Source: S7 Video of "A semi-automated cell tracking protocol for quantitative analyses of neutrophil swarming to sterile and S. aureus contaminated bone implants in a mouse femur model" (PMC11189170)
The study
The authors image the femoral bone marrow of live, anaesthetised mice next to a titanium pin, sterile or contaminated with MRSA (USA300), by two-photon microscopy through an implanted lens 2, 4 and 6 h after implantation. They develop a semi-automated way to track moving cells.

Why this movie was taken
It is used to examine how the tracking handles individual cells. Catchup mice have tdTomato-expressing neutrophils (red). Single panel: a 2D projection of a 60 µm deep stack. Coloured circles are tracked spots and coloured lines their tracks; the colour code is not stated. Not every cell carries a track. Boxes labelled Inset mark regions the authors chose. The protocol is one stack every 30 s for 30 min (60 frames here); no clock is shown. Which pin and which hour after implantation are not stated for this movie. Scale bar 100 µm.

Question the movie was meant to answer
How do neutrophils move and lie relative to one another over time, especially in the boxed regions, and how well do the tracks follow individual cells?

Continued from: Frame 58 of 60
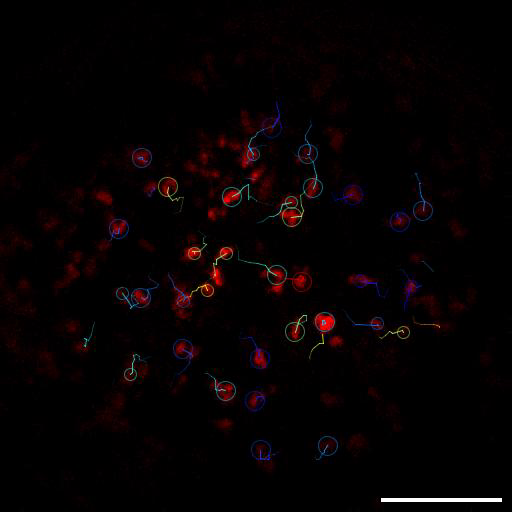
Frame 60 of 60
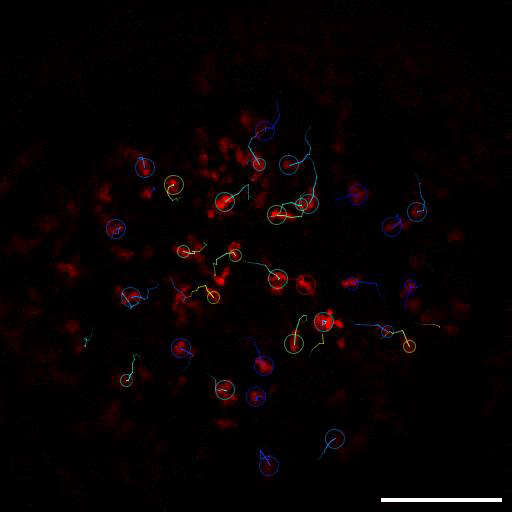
The neutrophils end the movie still trading partners. Above the centre, one cell crawls about 13 µm outward in 60 s with a tail behind it, reopening the recent contact from 12 to about 22 µm. The partner it leaves then meets another cell arriving from above, closing from 21 to about 6 µm. Below the centre, the brightest mass sprouts two lobes, either protrusions or a cell separating again, while a neighbour moves about 10 µm further off.

Tracks still fail at contact: in the former Inset 2 region the trailing body and the arriving cell sit under one spot, and at far left two spots become one.

Over the half hour, these cells crawled actively, met and parted within minutes, without lasting convergence. Local cues may have acted briefly, but nothing here required a sustained swarm signal or reveals whether bacteria were present. Tracks are most credible for bright, isolated cells. Partner counts and paths through contacts need checking by eye.

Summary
Marrow beside a freshly placed pin holds a neutrophil reserve inside injured tissue. In other work, CXCL12–CXCR4 signalling retains these cells, while damage signals, bacterial products and neutrophil-derived LTB4 mobilise and can swarm them. None of these signals is visible here; tdTomato shows only the neutrophils. The same cells appear in the authors' S2 movie, labelled infected pin, 4 h.

The cells began scattered or in small loose groups. By 1.5 min the fastest were crawling at about 15 µm/min, while some neighbours barely moved. Tracked cells averaged nearly 8 µm/min, like the 7.8 µm/min reported near skin damage (PMC7683517). A shared shift of about 2 µm/min, from drift or a common bias, underlay mixed individual headings. The Inset 1 cells touched, packed together by 3.5 min and loosened by 5 min. Similar meetings and partings continued, with bodies stretching forward and rears drawing in, as expected of actin-driven protrusion and probable myosin contraction. Clustering was strongest at about 18.5 min, at several sites, but most had opened by 20–21.5 min, although an irregular mass on the left lasted longer. Contacts resumed around Inset 2 at 25.5–28.5 min. At 29.5 min cells were still changing partners, without a durable swarm.

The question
The movie answers partly. Neutrophils crawl individually, with mixed headings, and most contacts last minutes. Inset 1 shows this best (frames 1–20), as does the crowd below the centre (35–44). In Inset 2, faint cells approach, overlap and partly separate (46–58).

Tracks look credible for bright, isolated cells. They become uncertain at contact: likely swaps or jumps (17, 26, 38, 52), and one spot over apparently several bodies (55, 60). Some apparent losses or switches later looked like interruptions or true passing (20, 46). Many cells carry no track, faint ones in Inset 2 and bright ones in Inset 1. The sister movies' captions say unmarked cells moved less than 16 µm, so absence need not mean missed detection. Projected depth prevents firm identities, and no ground truth gives an error rate. The motion alone does not show infection. In S2 the infected field carries about 25–47 tracks per frame and its sterile partner 5–12, but that is one field each.

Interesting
1. Several groups tightened together, then mostly opened within about 90 s (frames 38–41). A brief or weak attractant could do this; chance crowding or overlap in depth could too. In other work, GRK2-dependent desensitisation arrests swarming cells in stable clusters, and cells lacking it keep exploring (PMC8648768), so these cells may never have reached that arrest. Low confidence. Compare 3D contact durations with randomised tracks, then block the LTB4 receptor.

2. Cells sometimes shared a path or entered space another had just left (frames 17, 49, 55). Vessels or stroma may provide easy routes, or cells may share a cue. Low confidence, because some pairs soon diverged. Label vessels and matrix, and test whether different cells reuse paths at different times.

3. Fast cells lay beside nearly stationary ones (frames 4, 14). They may differ in maturity, adhesion or receptor state, or simply be pausing. The difference over short intervals is fairly secure, its cause unknown. Follow cells longer in 3D with CXCR2/CXCR4 reporters and test whether speed persists.

